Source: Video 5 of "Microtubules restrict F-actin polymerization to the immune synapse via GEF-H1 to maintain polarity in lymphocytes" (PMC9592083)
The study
The authors pair mouse B lymphoma cells (IIA1.6 line) with antigen-coated oil droplets in microfluidic traps. The droplet stands in for an antigen-presenting cell, and the contact site is the immune synapse. They film how the cell reorganises and use drugs to test the roles of the actin and microtubule cytoskeletons.

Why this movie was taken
It is part of the test of microtubules. Left panel: DMSO (solvent control). Right panel: nocodazole (labelled Noco), 5 µM, which depolymerises microtubules. Cells were pretreated for 1 h and the drug was kept in the medium. Hoechst labels the nucleus, shown dark on a light background; the rest of the cell is not labelled. The blue outline marks the droplet, coated with an antibody fragment that binds the B cell receptor. Spinning disk confocal stacks of 21 planes (0.7 µm apart) were taken every 30 s; the movie is probably a projection. By the methods, the cell arrives at the second frame, counted as time 0; the printed clock ends at 30:00 (min:s). The scale bar is probably 5 µm, as in the figures.

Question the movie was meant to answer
How does the nucleus behave over time after the cell meets the droplet, with and without nocodazole?

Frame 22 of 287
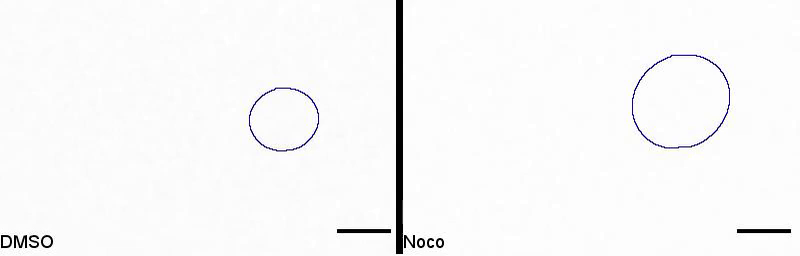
The system is a B cell about to meet its antigen, but neither trap holds a cell yet. Each contains only a droplet, which stands in for an antigen-presenting cell, and no Hoechst-stained nucleus lies beside either one. The unlabelled cytoplasm would not show, but a B cell's nucleus fills much of the cell, so its absence argues that no cell has arrived.

When a B cell arrives, the antibody fragment on the droplet should cross-link its B cell receptors and start signalling. In B cells generally, actin then reorganises at the contact, and the centrosome, tethered to the nucleus at rest, moves toward it (PMC4802043) with its microtubules, bringing lysosomes that help extract and process antigen. The nucleus, large and mechanically coupled to the cytoskeleton, has to make way, so its position and orientation report how the cell polarises.

Nocodazole removes the microtubule tracks and the forces they carry. In other cells, it also frees the RhoA activator GEF-H1 from microtubules, and in a suspended B cell line it sets off RhoA-dependent cortical contractions (PMC2705188). Any abnormal nuclear movement could therefore reflect lost microtubule forces, excess contractility, or both.

The nocodazole-side droplet is larger, about 9 µm across against 6 µm, so the two cells will meet surfaces of different curvature and area.

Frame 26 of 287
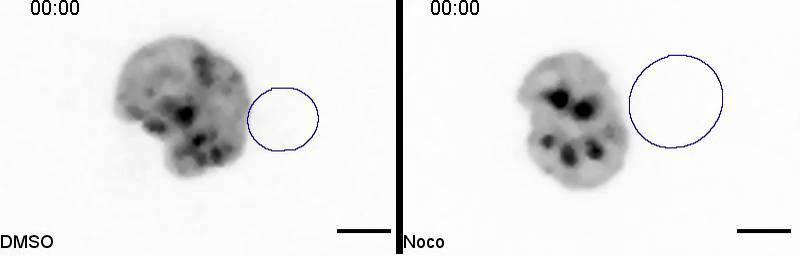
Both B cells have now reached their droplets, and at 00:00 each nucleus lies almost against the antigen surface, leaving little visible room for cytoplasm between them in this probable projection. Neither cell has yet cleared space at the contact.

Both nuclei are indented on a side turned away from the droplet. The DMSO cell's deep, wide notch points obliquely backward, about 125° from the direction of the antigen, while the nocodazole cell's shallower one faces almost straight away. In lymphocytes the centrosome often sits in such a notch; in the study's companion control with a labelled centrosome, it lies in one early in the contact. If it does here, the control cell's centrosome must travel around the nucleus, or the nucleus must turn by well over a right angle, to bring it to the synapse. With nocodazole, the notch persists after microtubule loss, so standing microtubule force is probably not essential to keep it.

The dense Hoechst spots are chromocenters, clustered AT-rich heterochromatin typical of mouse nuclei. In the DMSO cell several of them border the notch. With the notch, they provide landmarks for telling rotation from translation. One starting frame cannot yet reveal a drug effect.

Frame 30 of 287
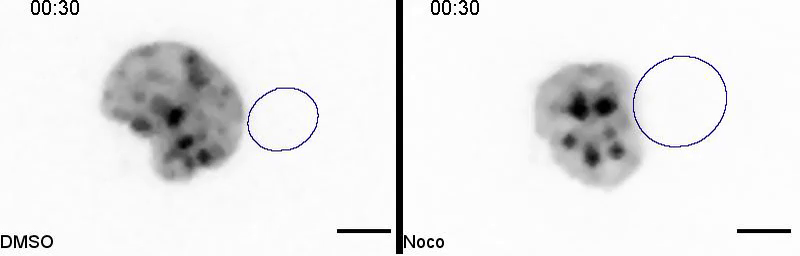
Over these first 30 s the two nuclei move in opposite directions. In the DMSO cell, the nucleus backs away from the antigen by about 1 µm. Its chromocenters keep their arrangement and the notch still faces obliquely away, so it has translated without turning. The small gap it leaves could be cytoplasm spreading into the contact, or the whole cell shifting in the trap; the unlabelled cell body cannot say which.

In the nocodazole cell, the nucleus advances about 1.5 µm and its flank flattens along the droplet. The droplet shifts slightly the same way, suggesting the cell pushes it as it settles. The paired bright chromocenters swing level while the three below barely change orientation, and the rear notch becomes shallower. This suggests a roll out of the image plane or nuclear deformation, not simple in-plane rotation. Excess contractility could drive this, but flow or settling is equally plausible this early.

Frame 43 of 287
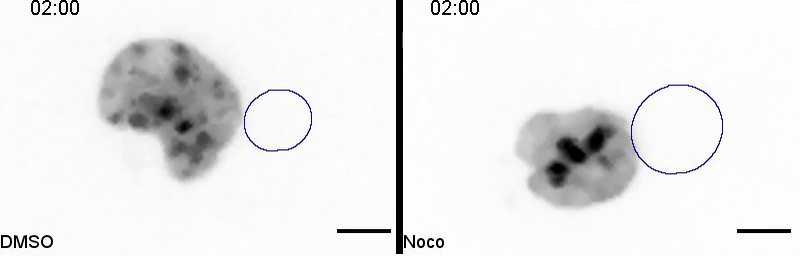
The two nuclei now behave differently: the control nucleus almost holds its orientation, while the nocodazole-treated one keeps turning. In the DMSO cell the notch still faces obliquely away from the antigen and the chromocenters largely keep their arrangement, turning only about 10°. The small gap at the droplet has narrowed, so the earlier retreat was not the start of sustained withdrawal. If the centrosome sits in that notch, nuclear rotation has not yet brought it to the synapse.

In the nocodazole cell, the rear notch is sharp at 01:00, almost lost at 01:30 and open again at 02:00, while chromocenters regroup at every step. Such rapid changes favour a roll out of the image plane, probably with some deformation, over simple sliding; chromocenters that seem to fuse may just overlap in projection. Cortical actomyosin flow, unrestrained by microtubules, could drive this. However, between 01:30 and 02:00 the droplet moves about 2.5 µm in the same direction as the nucleus, which moves about 4 µm, so much of that shift is motion of the whole cell–droplet pair.

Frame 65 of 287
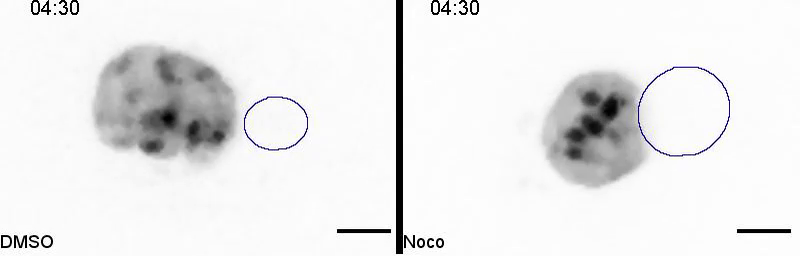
The control nucleus has begun to turn, bringing its indented side around toward the antigen. Between 03:00 and 04:00 the lobe beyond the notch swings toward the droplet, carrying its chromocenters with it, while those on the opposite side shift away. That opposite shift indicates rotation, but the notch also shrinks to a small dent, so the nucleus probably rolls out of plane or deforms as well. It then changes little by 04:30. If the centrosome sits in the notch, this turn would carry it toward the synapse; dynein pulling on microtubules is one candidate force, but neither is labelled.

In the nocodazole cell, the chromocenter axis tilts back and forth without settling, and the rear notch is lost as the outline becomes smooth. Merged chromocenters separate into about five, supporting projection overlap rather than fusion. Nuclear motion clearly persists without microtubules, consistent with actomyosin-driven turning, although the droplet drifts too. Both nuclei now rotate, so rotation alone no longer separates the treatments; persistence may.

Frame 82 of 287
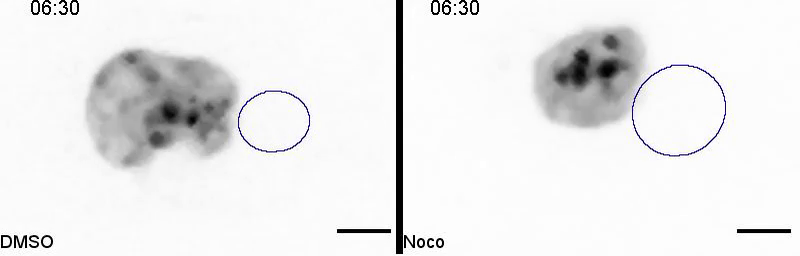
The control nucleus keeps turning at the same slow pace, while the nocodazole-treated nucleus sweeps around the antigen surface. In the DMSO cell, the chromocenters rotate together by another 20° or so, continuing the earlier direction at about 10° per minute. The small dent reopens at 05:30 into a deep notch, still bordered by chromocenters, that widens through 06:30. It now sits on the nucleus's flank, about 65° from the direction of the antigen and some 60° from where it began. If the notch holds the centrosome, it has come about halfway to the synapse, and such an even, one-way turn fits a sustained pull better than random jostling.

In the nocodazole cell, the nucleus slips one way along the droplet, then between 05:30 and 06:30 reverses by about 6 µm. The droplet barely moves, so pair drift cannot explain this. At 06:00 the nucleus is stretched along the droplet with its flank flattened and its chromocenters rearranged; by 06:30 it is rounder again. Either the nucleus moves inside the cell or the whole cell swings around the droplet. Actomyosin activity no longer confined to the contact could probably drive both, though flow in the trap remains possible.

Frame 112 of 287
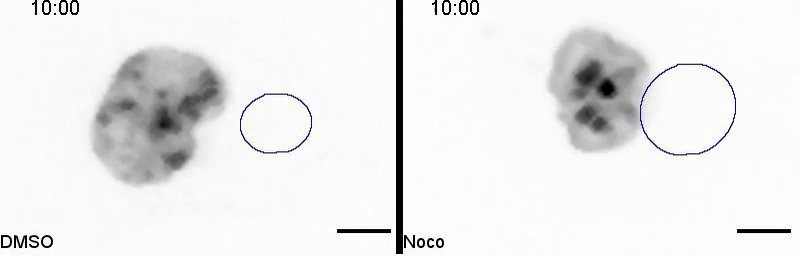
The control nucleus carries its indentation most of the way to the antigen, while the nocodazole-treated nucleus keeps reorganising without an indentation settling at the contact. In the DMSO cell the chromocenters keep their relative positions as they turn together by roughly 40–45°: about 27° by 09:00, then about 16° in the last minute. This is mostly in-plane rotation, and it continues the direction of the earlier turn. By 10:00 the notch faces obliquely toward the droplet, some 15° off its axis, and the nucleus has pulled back about 1 µm, opening room at the synapse. If the centrosome sits in the notch, it now has near-direct access to the contact, as expected if dynein-driven microtubule pulling turns the nucleus.

In the nocodazole cell the nucleus stays against the droplet. Its chromocenters regroup from a cluster into a ring and then two groups, and its outline becomes lobed, with a shallow dent facing away from the antigen. Excess contractility could probably deform it this way. Directed, lasting turning now separates this pair better than movement itself.

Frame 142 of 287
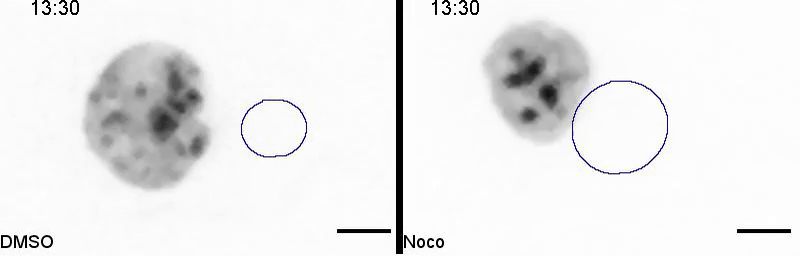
The control nucleus now brings its notch onto the antigen and backs away from the synapse. The notch and its flanking chromocenters rotate together by about another 30°, slowly until 12:30 and faster in the last minute; the notch faces the droplet by about 12:00 and still does at 13:30, although it has narrowed. The gap to the droplet widens from about 1 to 3 µm by 12:30 and then eases to a little over 2.5 µm, probably leaving room for the centrosome and organelles at the contact. In B cells the centrosome detaches from the nucleus as it polarises (PMC4802043), so it need not stay in the notch. Microtubule forces could both turn and retract the nucleus, but the whole cell may also have shifted.

The nocodazole-treated nucleus is quieter at first. Its outline bulges and rounds up, but its chromocenters largely keep their pattern until 12:30. Then the pair becomes restless: at 13:00 the droplet swings about 30° one way around the nucleus and overlaps it in the view, and by 13:30 it has swung back past its start while nucleus and droplet move about 6 µm together. The nucleus stays against the antigen with no notch facing it. The treatments now differ in final orientation and clearance, more than in amount of motion.

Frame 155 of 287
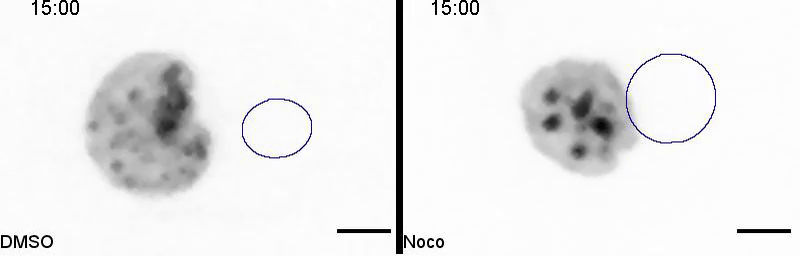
The control nucleus finishes its long turn, overshooting slightly while staying polarised. The chromocenters rotate by another 10–15°, so by 15:00 the notch points about 20° past the droplet axis, but it still looks toward the antigen and the gap stays near 3 µm. The notch reopens and deepens by 15:00, so its earlier narrowing was transient, and the chromocenters pack into a band along one side of it. Probably the centrosome and organelles occupy the space between notch and droplet, but neither is labelled.

The nocodazole-treated nucleus stays close to its droplet without keeping a fixed side toward it. Between 14:00 and 14:30 the droplet swings nearly 60° around the nucleus; the chromocenters turn the same way by only about 30°, then turn back by 15:00 while the droplet keeps its new bearing. A different nuclear flank therefore faces the antigen, and the small dent beside the contact is not aimed at it. Flow may have swung the pair, but the turn back shows nuclear orientation uncoupled from the contact, as expected if microtubules normally hold it there.

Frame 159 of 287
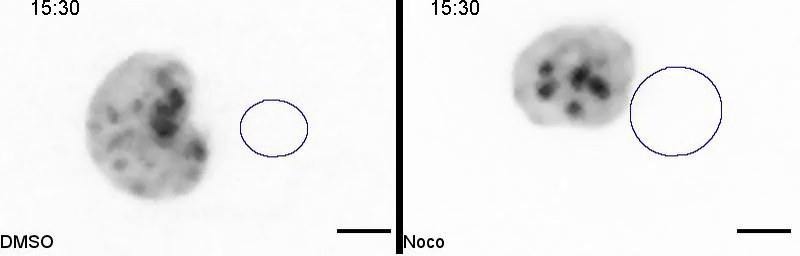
The control nucleus holds its polarised state, while the nocodazole-treated nucleus shifts around its droplet again. In the DMSO cell, the notch still faces the antigen with its chromocenters packed along one side, and the gap stays near 3 µm, so orientation and clearance are both being maintained.

In the nocodazole cell, the nucleus moves 3–4 µm sideways along the antigen surface while the droplet shifts about 1 µm the opposite way, so shared drift cannot explain it. The droplet's bearing from the nucleus changes by roughly 30°, yet the five main chromocenters keep their orientation, which also argues against the pair turning as one rigid body. Their spacing shrinks along the direction of travel, the nucleus becomes shorter on that axis, and the dent beside the contact disappears. A partial roll out of plane or nuclear flattening could do this, probably driven by actomyosin. Another flank now faces the antigen, though whether the nucleus slid inside the cell or the whole cell moved remains unresolved.

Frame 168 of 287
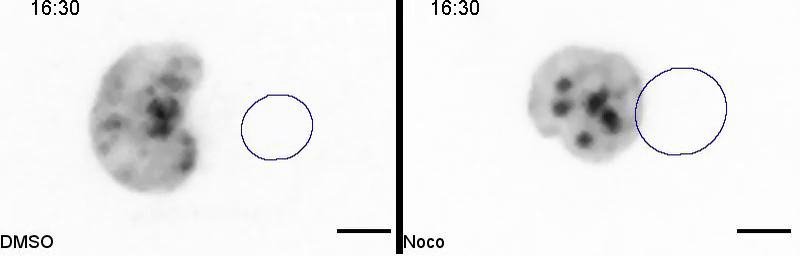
The control nucleus corrects its aim at the synapse, so its polarity is maintained with small adjustments, not a fixed lock. In the DMSO cell, the chromocenters and both lobes turn back together by about 10–15°, mostly after 16:00, the first clear reversal of the long turn. One lobe advances as the other retreats, and the notch broadens toward the droplet. The gap stays near or above 3 µm, leaving the presumed centrosome pocket open to the contact. Microtubule pulling on a slightly off-axis nucleus could do this.

In the nocodazole cell, the nucleus slides about 2.5 µm along a nearly stationary droplet, mostly before 16:00, and stays pressed against it. The nucleus then becomes rounder and a sharp notch opens on its side, facing obliquely away from the antigen. The five chromocenters stay recognisable, but some pairs tilt 15–20° while the leftover rear pair hardly turns, suggesting deformation or a partial roll, probably from actomyosin. Without microtubules this nucleus can still indent; what it lacks is an indentation aimed at the synapse.

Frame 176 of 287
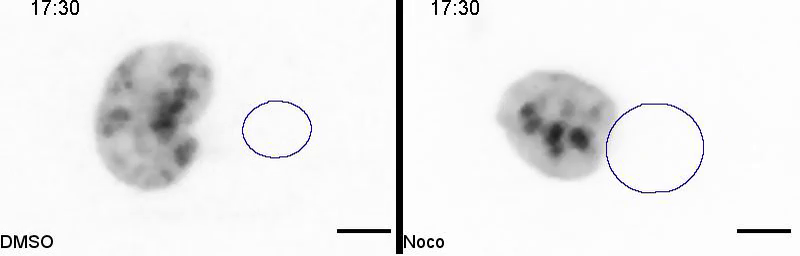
The control nucleus keeps its indentation at the synapse, with only a small aim correction, while the nocodazole-treated nucleus reorganises again beside its droplet. In the DMSO cell, one lobe advances about 1 µm and the chromocenter band tilts with it, so the notch becomes narrower and turns about 10° off the droplet axis. The pocket stays open, though clearance at the advancing lobe falls to a little under 3 µm. This is probably small fluctuation around a maintained polarity.

In the nocodazole cell, nucleus and droplet drift several micrometres together, mostly after 17:00. The droplet's bearing changes by only about 15°, but the chromocenters tilt 20–35° the opposite way, and the lone one closes up on the central pair while two fainter spots appear. That fits a partial roll out of plane, plus deformation as the nucleus elongates. The side notch almost disappears within a minute, so its indentation was transient, whereas the control's persists and stays aimed at antigen.

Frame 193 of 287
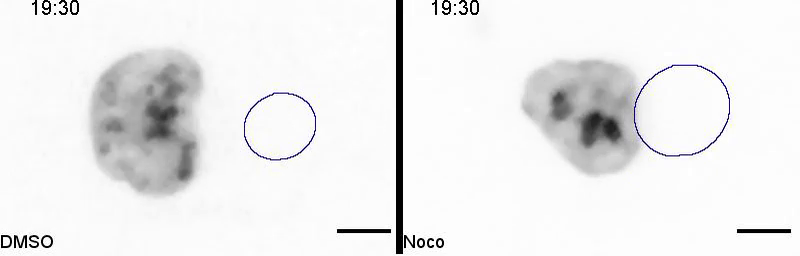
The control nucleus keeps its polarity through another small swing, and the notch becomes shallower. In the DMSO cell, the lobe that had advanced stays forward until 18:30, then retreats by 19:00 as the chromocenter band tilts back by 10–20°. The notch is nearly flat at 19:00 and a shallow dent at 19:30, but this side faces the antigen squarely and clearance rises to almost 4 µm. Orientation and clearance therefore do not require a deep notch; a slight roll or relaxed local pressure could make it shallower.

The nocodazole-treated nucleus stays pressed to its droplet while its shape fluctuates. Two opposing dents pinch it at 18:00 and are gone by 18:30; it then rounds up and becomes tapered at the rear by 19:30. Between 18:30 and 19:30 nucleus and droplet travel a little over 4 µm together, while the droplet's bearing swings about 15°, mostly by 19:00, and the main chromocenter axis ends near its starting angle. The cell probably still has contractile force, but no sustained cue keeping one nuclear side at the synapse.

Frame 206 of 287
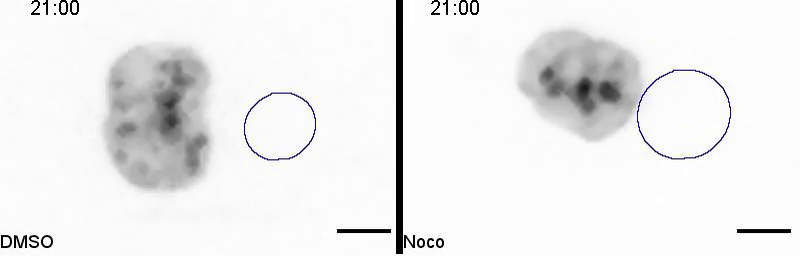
The control nucleus keeps its indented side on the antigen but gives back some clearance. In the DMSO cell, one lobe retreats and the other advances by 20:30, then both level out by 21:00, a swing of roughly 10° that corrects itself. The notch is clear at 20:00 and shallow again by 21:00. The nucleus moves toward an almost stationary droplet, so the gap falls from almost 4 to about 3 µm. Retraction is therefore not one-way; microtubule pulling probably balances other forces, though the whole cell could have shifted.

The nocodazole-treated nucleus stays close to its droplet but slips about 3 µm along it. The droplet moves and returns by 20:30, while the nucleus only partly follows. The chromocenter axis turns 20–25° by 20:00, then partly back by 20:30, and the tapered nucleus becomes oval, then lobed, with dents that change place every 30 s. Such brief dents suggest fluctuating squeezing, probably by actomyosin, plus partial rolling, and none becomes a stable pocket at the contact.

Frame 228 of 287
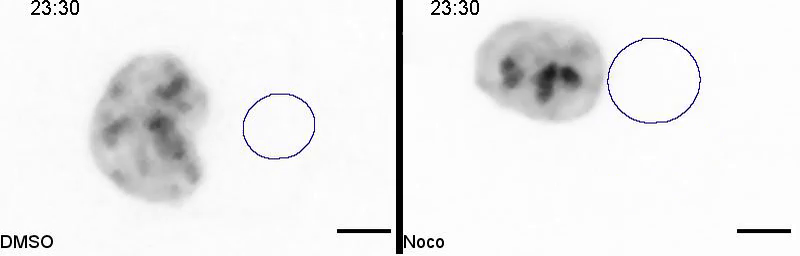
The control nucleus reopens a deep indentation toward the antigen, so the earlier flattening was temporary and its polarised state persists. In the DMSO cell, a notch reappears by 22:30. One lobe retreats at 23:00 and comes forward again by 23:30, leaving a C-shaped nucleus with chromocenters lining the indentation. The lobes stay about 3 µm from the droplet while the rear moves back over 1 µm, so the pocket deepens without the whole nucleus withdrawing. Microtubules and organelles around a centrosome could be pressing into it, though none is labelled.

The nocodazole-treated nucleus stays beside its droplet, and this time the two rock together: the droplet's bearing and the chromocenter axis swing back and forth by about 20–30° in step. One flank therefore keeps facing antigen for these minutes, so the uncoupling I described is intermittent. The chromocenter pattern at 21:30 returns at 23:30, while dents appear mainly in the tilted views; some brief dents I attributed to squeezing may therefore reflect reversible out-of-plane rolling, driven by flow or cortical actomyosin.

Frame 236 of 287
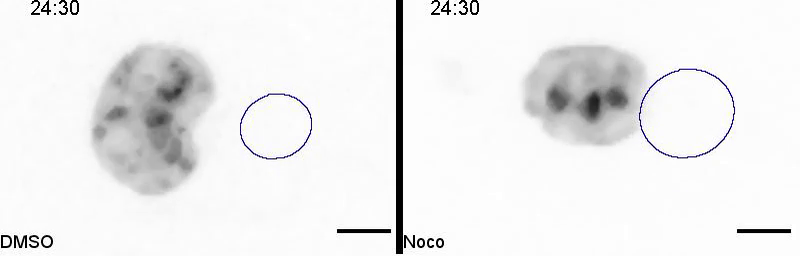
The control nucleus keeps its pocket toward the antigen, while the nocodazole-treated nucleus keeps its flank there and indents behind. In the DMSO cell, one lobe edges forward and the other eases back, each by about 0.5 µm, a tilt within its earlier self-correcting swings. The notch stays deep and lined by chromocenters, and both lobes remain about 3 µm from the droplet, so polarity is maintained.

In the nocodazole cell, nucleus and droplet drift about 4 µm together by 24:00, then the nucleus presses about 1 µm closer to the stationary droplet. Its row of chromocenters keeps pointing roughly at the antigen, tilting only about 10° and back. Paired spots merge as a rear dent opens, so a slight roll probably accompanies deformation. Stable orientation can thus last a few minutes without microtubules; what this cell still lacks is clearance and an antigen-facing indentation.

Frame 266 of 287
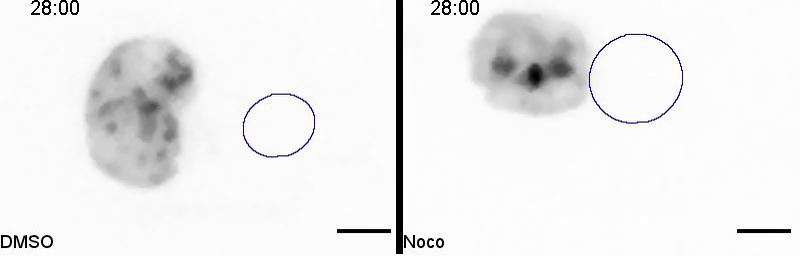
The control nucleus withdraws further from the synapse while staying polarised. One lobe retreats about 1 µm by 25:00 with the rear nearly still, so this first step is mostly reshaping. Clearance then holds until 27:00, and by 28:00 the whole nucleus has moved back by nearly another 1 µm from an almost stationary droplet. The notch becomes shallower but still faces the antigen, with chromocenters beside it. Microtubule forces or growing organelle crowding at the contact could drive this, as could movement of the whole cell.

The nocodazole-treated nucleus stays against its droplet. Its chromocenter row tilts only about 10° and returns, while paired spots repeatedly separate and merge, which fits slight, reversible rolling. The droplet swings about 15–20° around the nucleus at 25:30 and returns by 26:00. Between 27:30 and 28:00 the pair jumps about 6 µm together. Apart from such brief swings, one flank has now faced the antigen for several minutes, in contrast to the earlier wandering. Contact or quieter cortical flow could stabilise it without microtubules; the lasting differences are clearance and an antigen-facing notch.

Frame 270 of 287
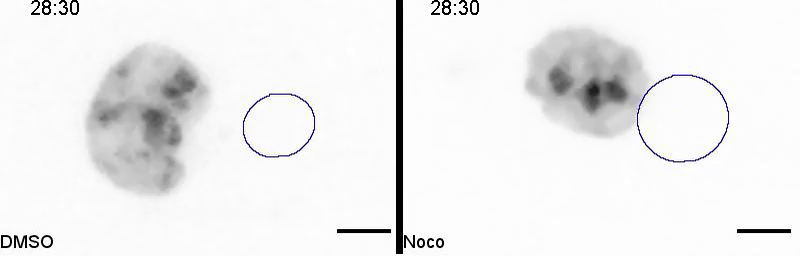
The control nucleus gives back part of its clearance by pushing one lobe forward, without losing its polarity. In the DMSO cell, that lobe advances a little over 1 µm in 30 s while the rear and the droplet stay almost still, so the nucleus reshapes more than it translates. Its chromocenters move with the lobe, and the central ones crowd together. The indented side still faces the antigen, with about 3 µm of room at the nearest lobe, so the extra withdrawal I described was partly reversible at the lobe. Fluctuating cortical or microtubule forces probably move it.

The nocodazole-treated nucleus and its droplet drift about 5.5 µm together, so this large displacement is mostly pair motion, perhaps flow in the trap. The droplet's bearing and the chromocenter row turn the same way by only about 10°, keeping the same flank on the antigen. The central chromocenter lengthens and a small bulge appears at the rear, suggesting slight rolling or deformation. Without microtubules this orientation still persists, but neither clearance nor an antigen-facing notch develops.

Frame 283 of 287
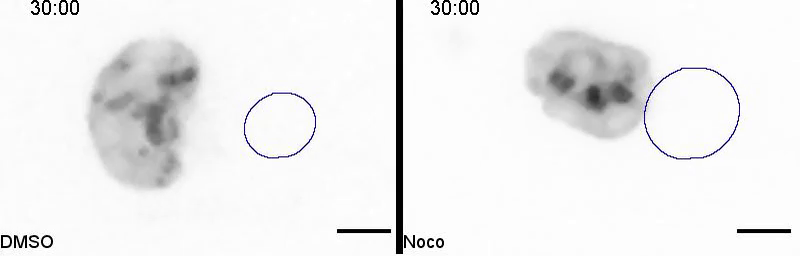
The control nucleus ends the recording polarised, with its clearance restored, so the lobe advance I described at 28:30 was transient. In the DMSO cell, most of the withdrawal comes between 29:00 and 29:30, when the whole nucleus backs away by nearly 1 µm. By 30:00 the other lobe has come forward again, leaving a shallow notch facing the antigen, lined by chromocenters, and about 4 µm of room at the nearest lobe. Microtubule forces and organelles at the synapse probably maintain this arrangement against small fluctuations.

The nocodazole-treated nucleus stays against its droplet and rocks briefly. At 29:30 its paired chromocenters separate and the rear dent fills in; by 30:00 both changes have reversed, fitting a small roll out of plane.

In this pair, losing microtubules does not stop nuclear movement, indentation or even late stable orientation. What never develops is lasting clearance with an antigen-facing notch. One cell per condition cannot separate lost microtubule forces from excess contractility, and droplet size also differs.

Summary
A B cell that meets antigen reorganises toward the contact, and its large nucleus must make way. At 00:00 both nuclei lie almost against their droplets, with indentations turned away, obliquely in the control.

From about 02:00 the control nucleus turns one way at roughly 10° per minute until about 15:00, some 130° in all. Its notch is on the flank by 03:00, about 65° from the antigen at 06:30, and faces it by 12:00. Clearance grows from about 1 µm at 10:00 to 3 µm by 12:30. The nucleus overshoots slightly, turns back, and then holds this state through swings of 10–20°, ending at 30:00 with about 4 µm of room. Neither centrosome nor motors are labelled here, but in the study's companion control the labelled centrosome starts in a nuclear notch, turns toward the droplet with it, and then leaves it for the synapse. Dynein pulling on microtubules is a candidate force.

The nocodazole-treated nucleus stays beside its droplet throughout. It rolls, deforms and slips around the antigen surface, with dents that often vanish within a minute or so. The droplet's bearing from the nucleus wanders over about 70°, against 14° in the control. From about 21:30 one flank mostly keeps facing the antigen, but no lasting clearance or antigen-facing notch develops. Actomyosin probably drives much of this: a companion nocodazole-treated cell blebs and forms actin patches away from the contact, and the one also given a myosin inhibitor does not bleb. Nocodazole also makes suspended B cells contract through RhoA (PMC2705188). The pair's shared excursions of up to 6 µm could come from the cell or from flow.

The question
The movie answers partly. With DMSO, the nucleus rotates steadily until its indentation faces the droplet, backs away and stays polarised: compare 00:00 (frame 26), 06:30 (82), 13:30 (142), 15:30 (159), 23:30 (228) and 30:00 (283). With nocodazole, the nucleus keeps moving but stays near the contact without a lasting antigen-facing notch (frames 82, 159, 228, 283). Microtubules therefore appear necessary for directed, maintained turning and clearance, not for movement itself. One cell per condition, unequal droplets, drift, probable projection and an unlabelled cell body limit this. This movie alone cannot separate lost microtubule forces from excess contractility.

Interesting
1. *Turning precedes most clearance.* About 90° of the control turn is done by 10:00, before the main retreat between 10:30 and 12:30, and the nucleus later keeps its aim when the notch flattens (19:00). Orientation, indentation and retraction may be partly separate processes. In B cells the centrosome can detach from the nucleus as it polarises (PMC4802043), which might mark the switch. Confidence: moderate for the order in this cell, low for generality. Test: label centrosome, microtubules and membrane in many cells, and inhibit dynein.

2. *Chromocenters line the control notch.* They border it from 00:00, most clearly between 05:30 and 23:30, and more loosely at the end. Heterochromatin might be anchored or compacted near a site of force, or simply lie there by chance or projection. Confidence: moderate for the position, low for the cause. Test: measure their 3D distance to the notch and centrosome, and disrupt LINC complexes or lamins.

3. *Nuclear orientation settles late in nocodazole.* One flank mostly faces antigen after 21:30, apart from brief swings. Contact adhesion or declining cortical flow could stabilise it without microtubules. Confidence: low. Test: image nucleus, actin and myosin together, with nocodazole plus ROCK inhibition or GEF-H1 depletion, using size-matched droplets.

